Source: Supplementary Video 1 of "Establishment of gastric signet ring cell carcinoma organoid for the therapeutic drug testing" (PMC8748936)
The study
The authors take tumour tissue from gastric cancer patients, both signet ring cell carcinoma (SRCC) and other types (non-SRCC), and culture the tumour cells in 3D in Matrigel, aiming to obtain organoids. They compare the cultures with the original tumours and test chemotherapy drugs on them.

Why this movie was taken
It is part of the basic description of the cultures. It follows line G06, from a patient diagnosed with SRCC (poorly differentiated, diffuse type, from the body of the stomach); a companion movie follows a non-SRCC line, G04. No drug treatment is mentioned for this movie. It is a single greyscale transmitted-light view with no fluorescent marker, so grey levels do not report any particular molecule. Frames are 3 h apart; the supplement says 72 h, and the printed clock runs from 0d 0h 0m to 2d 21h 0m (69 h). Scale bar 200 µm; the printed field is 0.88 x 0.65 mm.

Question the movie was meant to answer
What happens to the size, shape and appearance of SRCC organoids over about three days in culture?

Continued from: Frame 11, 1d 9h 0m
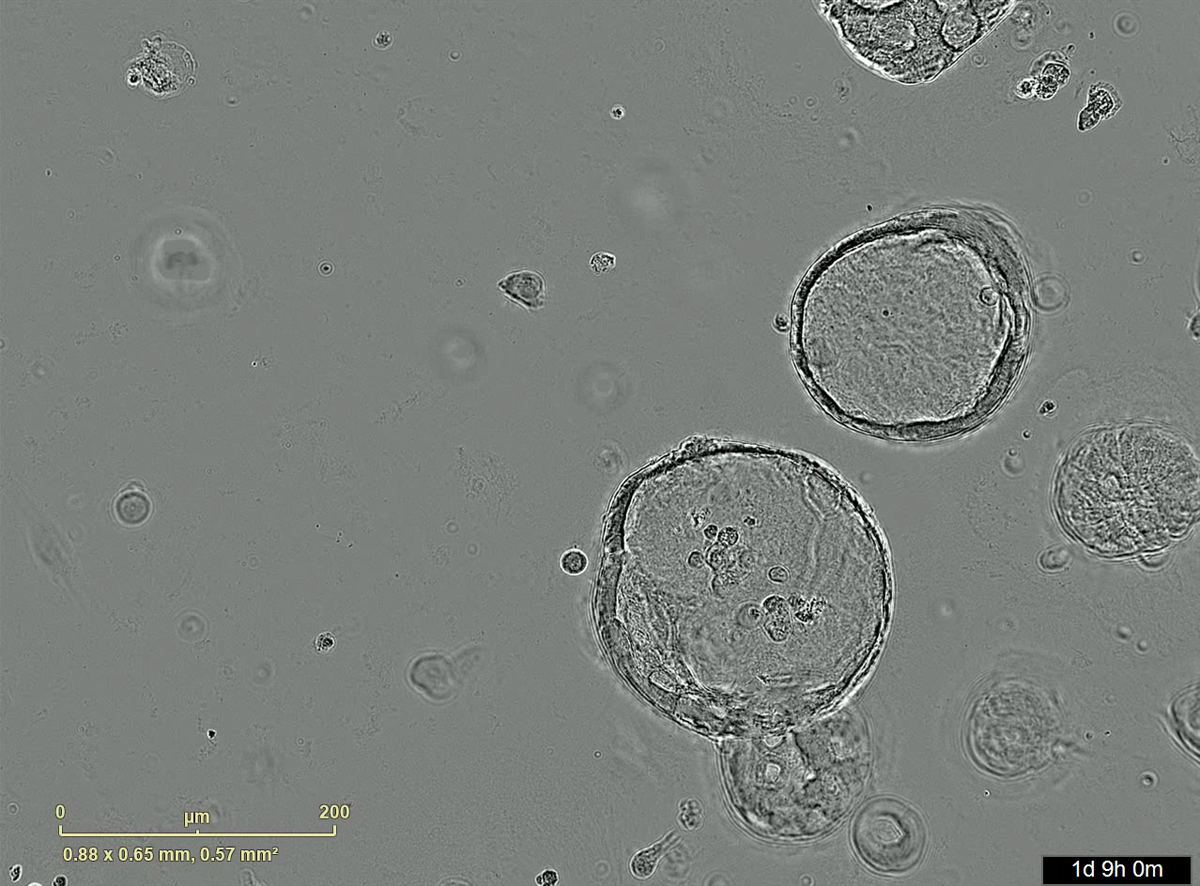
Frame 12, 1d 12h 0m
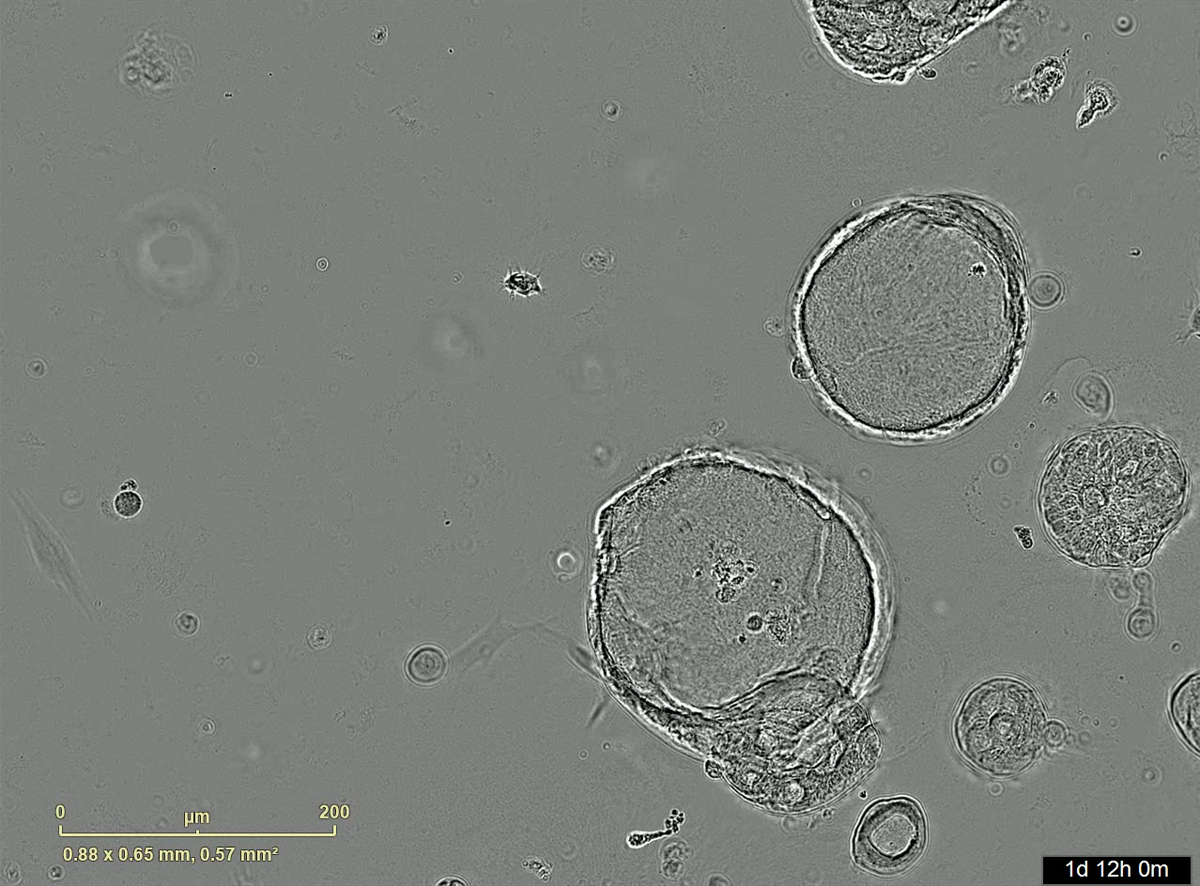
The largest cyst and its small neighbour are becoming one structure. The neighbour is drawn about 20 µm closer and broadens at its base, its outer edge runs smoothly into the cyst wall, and its tissue now arches into the cyst's lumen. Adhesion between the two epithelia, followed by contraction or cell rearrangement, would do this. An intact border still separates them, so the walls have joined but the lumens have not visibly connected. Overlap in depth could mimic part of this, and the focal plane has shifted.

The cyst's sharp outline barely changes, but blurred wall now lies outside it, so a pause in filling cannot be told from focus moving off its widest level. The same shift could explain why its trapped bodies look fewer and more granular. The formerly two-lobed cyst also holds its size, and its right-hand cap looks thinner, so the earlier thickening was either brief or partly a matter of focus and tilt.

The burst organoid, now about 110 µm across, contains many small compartments in a rosette-like pattern, which supports re-formation of small lumens. The isolated cell is spiky again. A branched spindle cell with its own cell body now stretches between the round cell and the largest cyst.

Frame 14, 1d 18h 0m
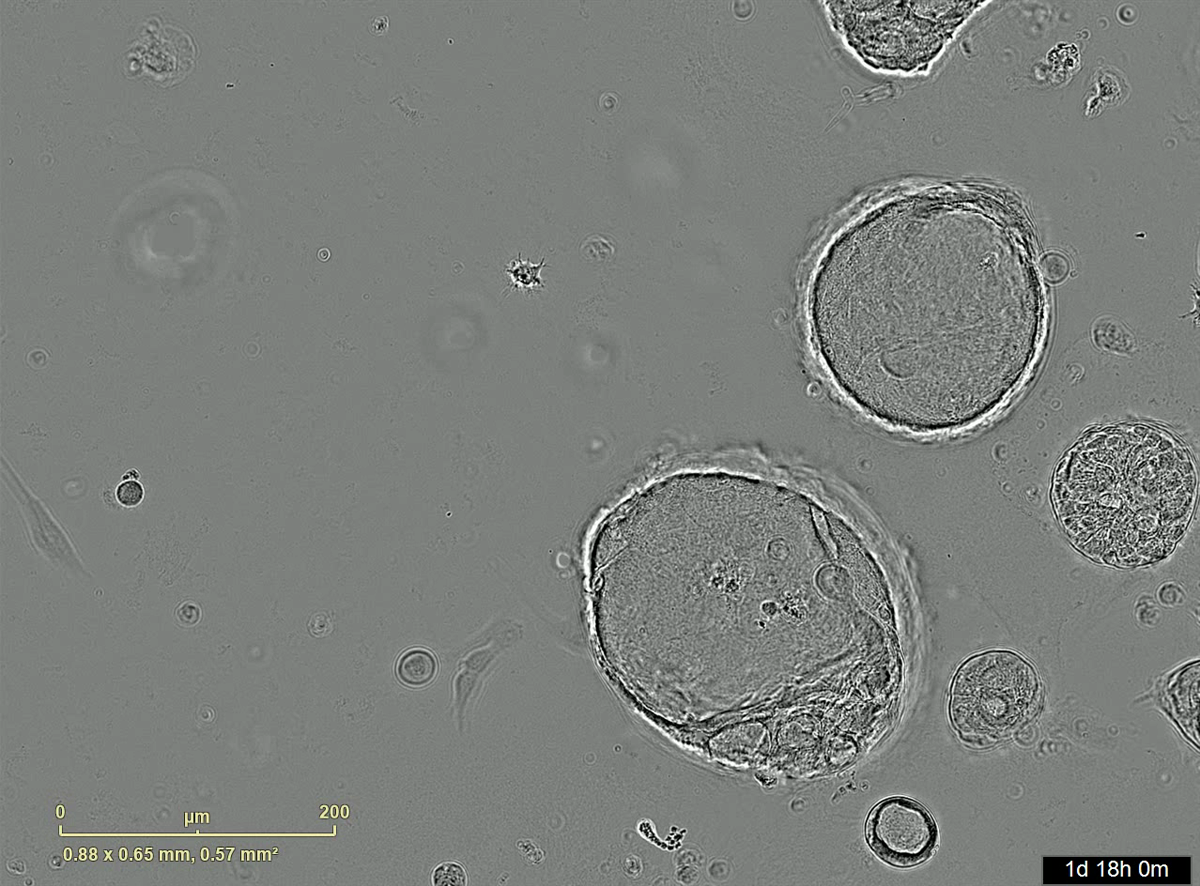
The small neighbour is being absorbed into the largest cyst, confirming the fusion. At 1d 12h it still bulged outward; by 15 h the bulge had flattened but an angular corner with a notch remained on its right side, and by 18 h one smooth outline encloses both. The pair shortens from about 263 to 225 µm along the joined direction while the cyst widens from about 210 to 232 µm. This is mainly rounding, as expected when cohesive epithelia minimise their surface under tension. The neighbour's tissue spreads into a crescent with clear chambers, still bordered from the main lumen, so the lumens have not visibly joined. A smooth body about 25 µm across appears near the opposite ridge, perhaps a vesicle or swollen cell brought into focus.

The formerly two-lobed cyst grows by roughly 10% in area, a slow gain that is uncertain because its wall is blurred. The burst organoid stays compact and finely compartmented, so its lumen is not quickly restored.

The spindle cell draws away from the round cell, which keeps its smooth outline. Fine projections extend from the organoid entering at the right edge, though their cellular origin is unclear.

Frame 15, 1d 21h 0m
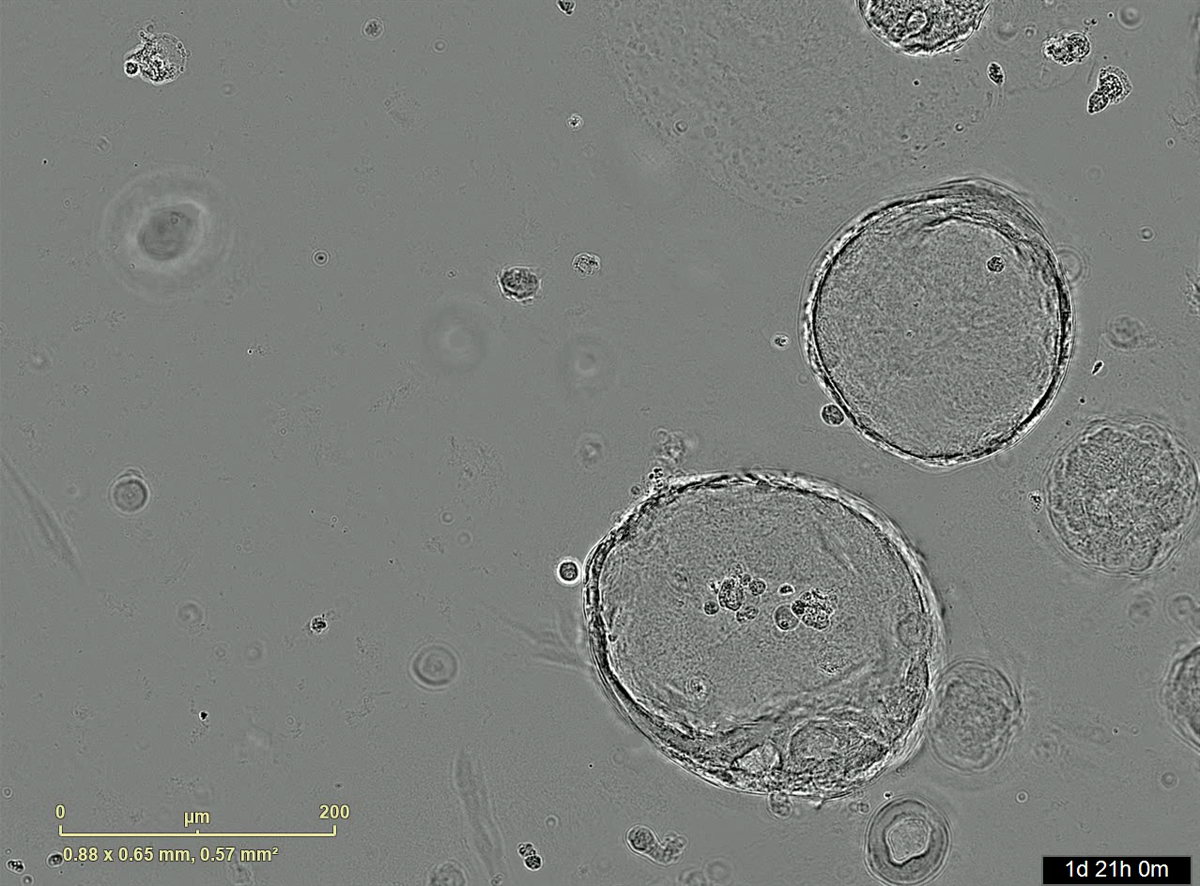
The organoid at the top edge has probably burst, the second such event. Its visible part narrows from about 120 to 95 µm and pulls back toward the edge by nearly 20 µm, while a faint, finely granular patch nearly 300 µm across appears in the gel beside it. As with the earlier burst, this is most likely expelled fluid or mucin with debris; the breach is out of view.

Meanwhile the two big cysts keep filling. The largest widens from about 232 to 253 µm and the formerly two-lobed one enlarges as well; sharp outlines suggest 15–20% in area, but counting the wall that was blurred before, the gain is nearer 7–11%. Focus now lies nearer their widest level, so there need not have been any earlier pause. The absorbed neighbour remains a chambered crescent. The largest cyst's opposite ridge is no longer distinct, but refocusing could hide it. Its trapped bodies look round and separate in this sharper view, so they persist as whole shed cells.

As it expands, the cyst reaches the lower-right organoid, or overlaps it in depth. An elongated cell, probably the same spindle cell, now lies about 90 µm from its former place, so it has probably crawled through the gel.

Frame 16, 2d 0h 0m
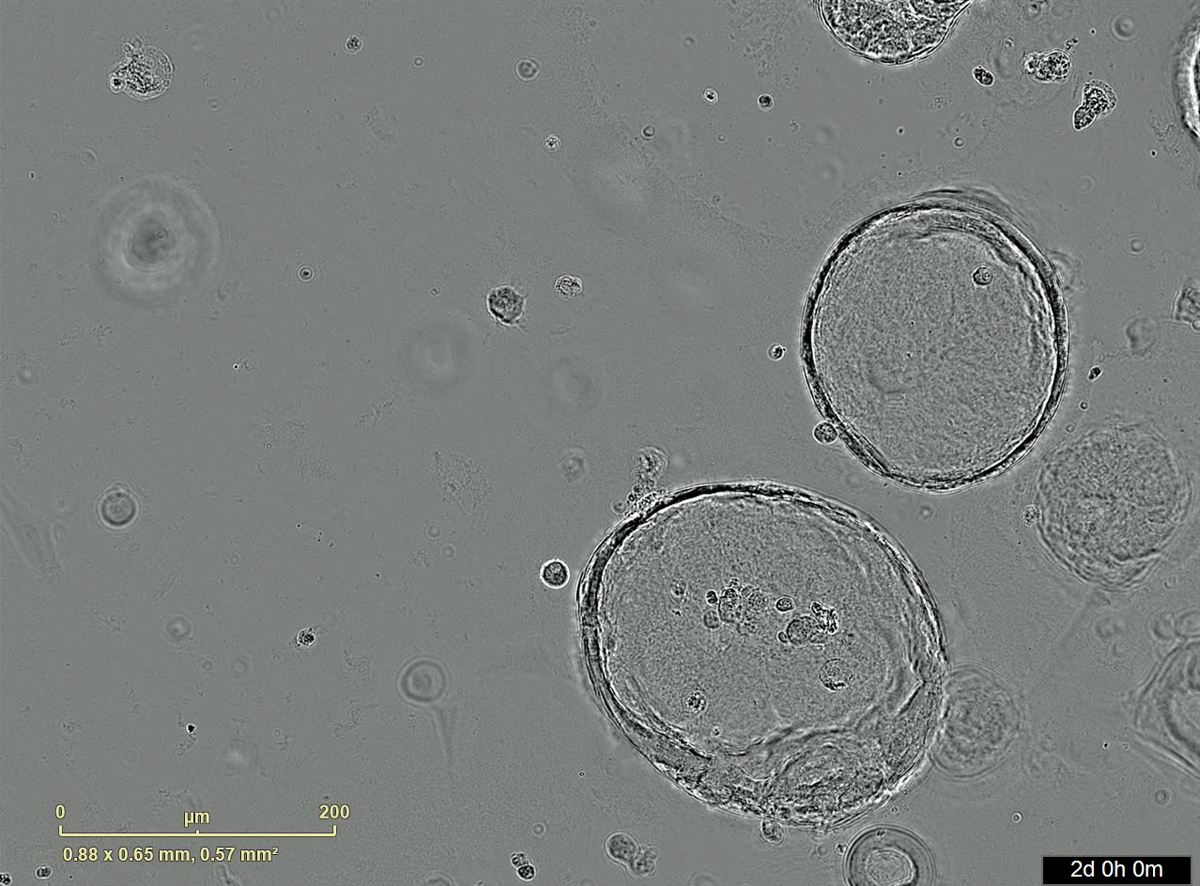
The largest cyst keeps filling: it reaches about 267 µm by 250 µm, a gain of roughly 7–9% in area, while the formerly two-lobed cyst gains about 3–6%. The absorbed neighbour loses its brightest clear chamber and keeps one round compartment. That chamber may have merged or drained, or moved out of focus, but a border still separates it from the main lumen. Trapped clumps remain as separate round bodies, consistent with dead cells losing adhesion.

The lower-right organoid stays against the cyst's flank and shifts about 10 µm outward relative to surrounding debris, so the expanding cyst may be pushing it through the gel.

The patch beside the top organoid has mostly faded within 3 h, as dispersing fluid or mucin would. The organoid itself stays small, rounded and finely granular. It already held several small chambers before it shrank, so its compartments cannot be credited to the burst; what changed is its size and the clear spaces within it. A fine straight strand now leaves the first burst organoid; its origin is unclear.

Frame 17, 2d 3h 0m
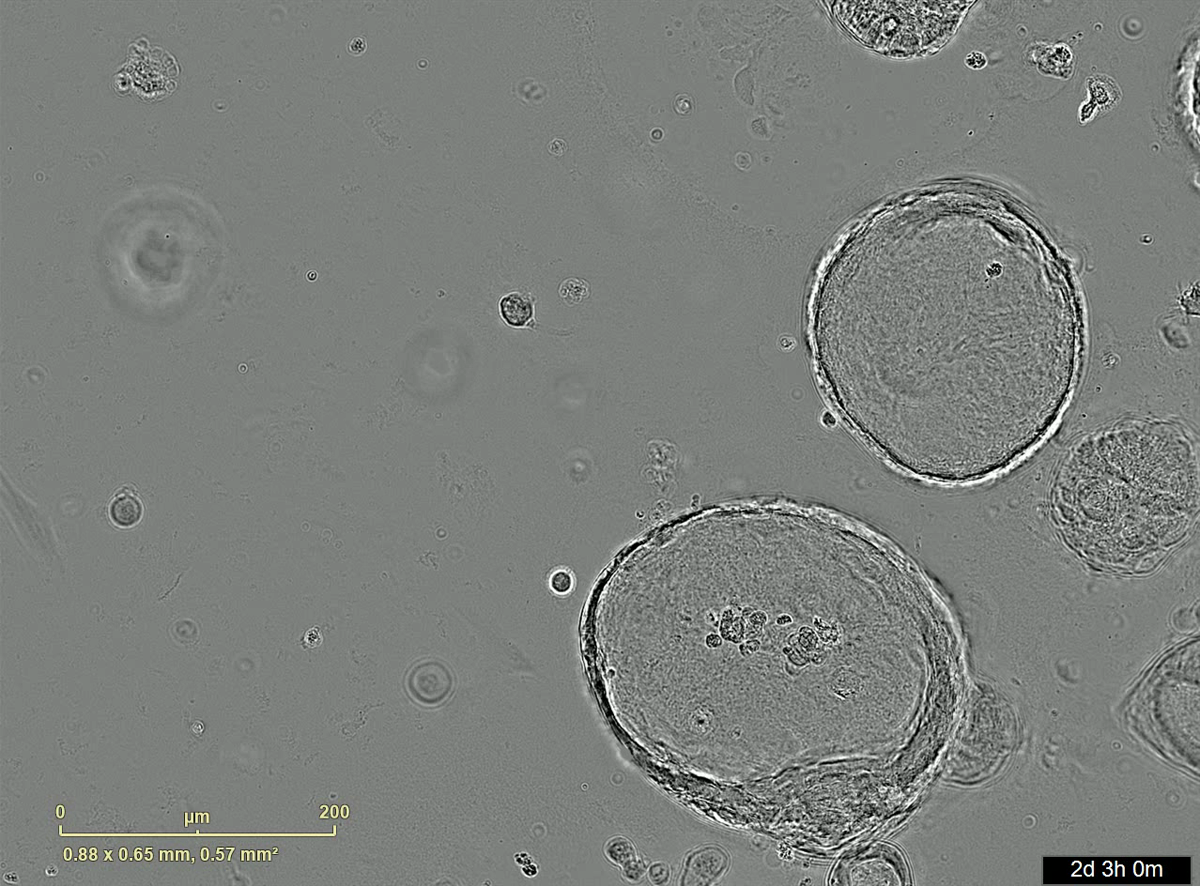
The largest cyst keeps inflating at about the same pace, from roughly 267 by 250 to 279 by 261 µm (6–9% in area), and the formerly two-lobed cyst gains about 5–8%. Both still seem well sealed, probably with continued secretion into their lumens.

The absorbed neighbour is becoming part of the cyst wall. Its last round compartment is no longer distinct, its tissue forms a dense crescent continuous with a thick band up the right flank, and the angular notch there has smoothed. Lumen pressure probably flattens it while its chambers drain or close, although refocusing contributes. A border still faces the main lumen, so I see no opening between the two.

The lower-right organoid's outer edge stays nearly still as the cyst advances, weakening my pushing idea: it is being compressed or overlapped in depth. A small thick-walled cyst now also abuts the crescent.

The burst organoid keeps its radiating clefts without a large lumen. The isolated cell is rounder, with one short spur; the curved strand beyond it lies apart in the gel and is not clearly part of the cell.

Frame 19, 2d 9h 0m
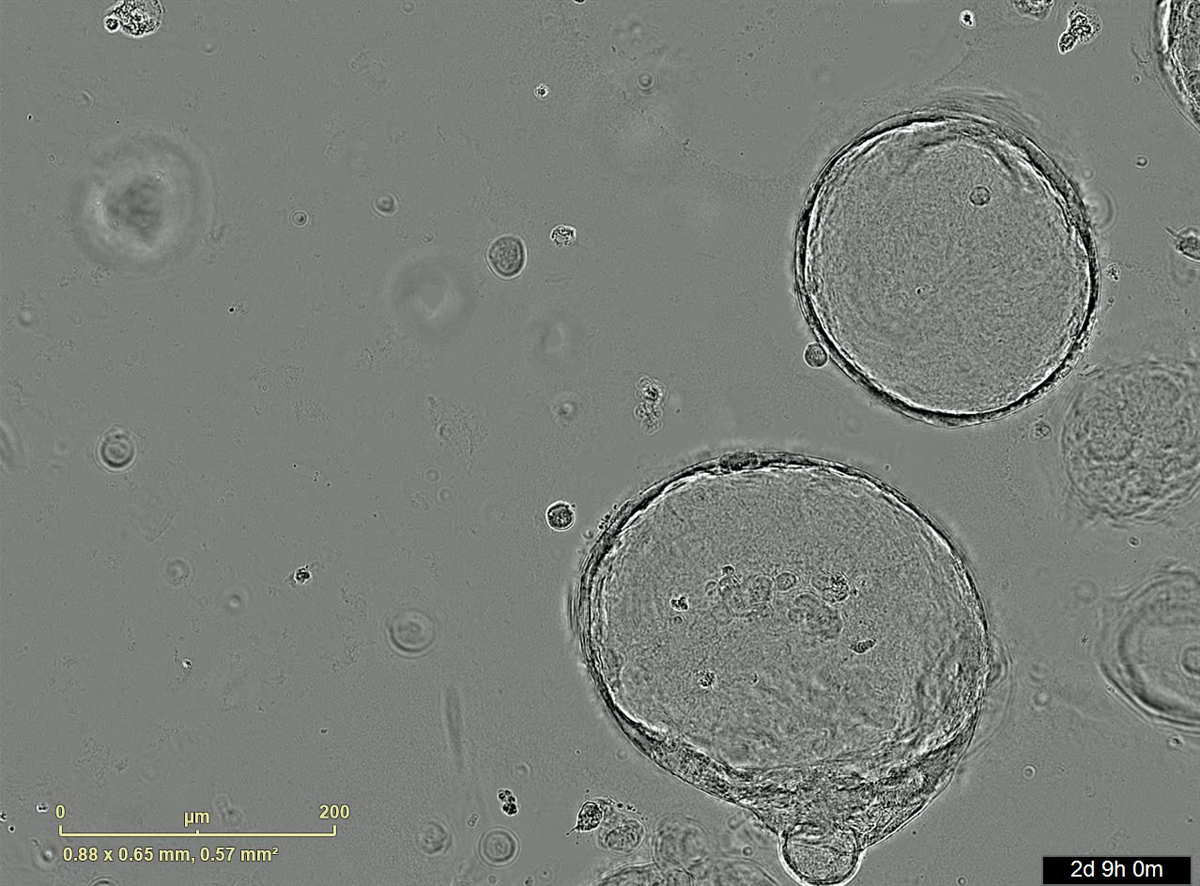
The two large cysts keep filling, and the biggest is now attaching to another small cyst at its lower pole. Its width rises from about 279 to 299 µm, a gain of roughly 13–17% in area over 6 h. The formerly two-lobed cyst gains about 10–14% and is nearly round, as expected for a sealed wall under even fluid pressure. A third, thick-walled cyst at the right edge also loses its pointed outline, so inflation is not limited to these two, although it is out of focus.

After allowing for drift of the whole field, the small cyst shifts by 25 µm or more along the crescent, whose tissue now tapers to meet it. Adhesion followed by tension would explain this, echoing the earlier fusion, but its own outline is intact. The lower-right organoid is no longer distinct beside the cyst; granular tissue now lies inside the cyst's outline there, so it may be incorporated or simply overlapped in depth.

Trapped bodies look paler in both cysts, probably through refocusing. The isolated cell is a smooth oval without visible spikes, but soft focus could hide short ones.

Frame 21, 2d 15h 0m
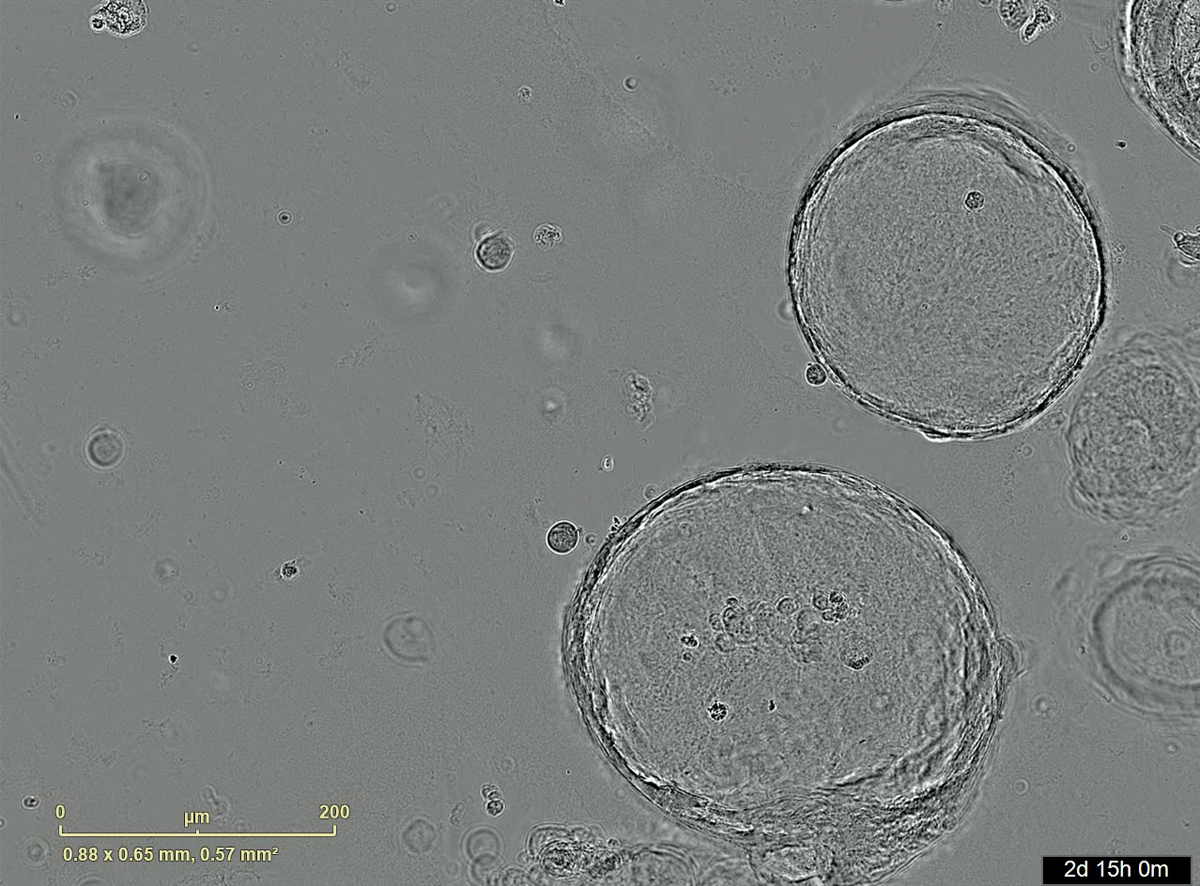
The biggest cyst is taking a second small cyst into its wall, confirming the attachment suggested at 2d 9h. At 12h the small cyst keeps a recognisable outline as the crescent spreads around it; by 15h its bulge has flattened into the crescent, leaving a pale compartment. Adhesion plus surface tension would explain this, as in the earlier fusion, though the field edge cuts off part of the joint and no opening into the main lumen is visible.

Filling continues in both large cysts. The biggest widens from about 299 to 319 µm, and the formerly two-lobed one gains roughly 10% in area, so neither shows signs of leaking. Cells just below the biggest cyst are displaced by 25 µm or more, probably as it expands through the gel.

Trapped bodies look crisp again, confirming that their paleness was focus. One now appears as a swollen sphere with dark granules on one side, consistent with a degenerating cell. The burst organoid still lacks a large lumen. The isolated cell itself stays round; a separate small round cell, apart from it at 12h, now touches it or overlaps it in depth.

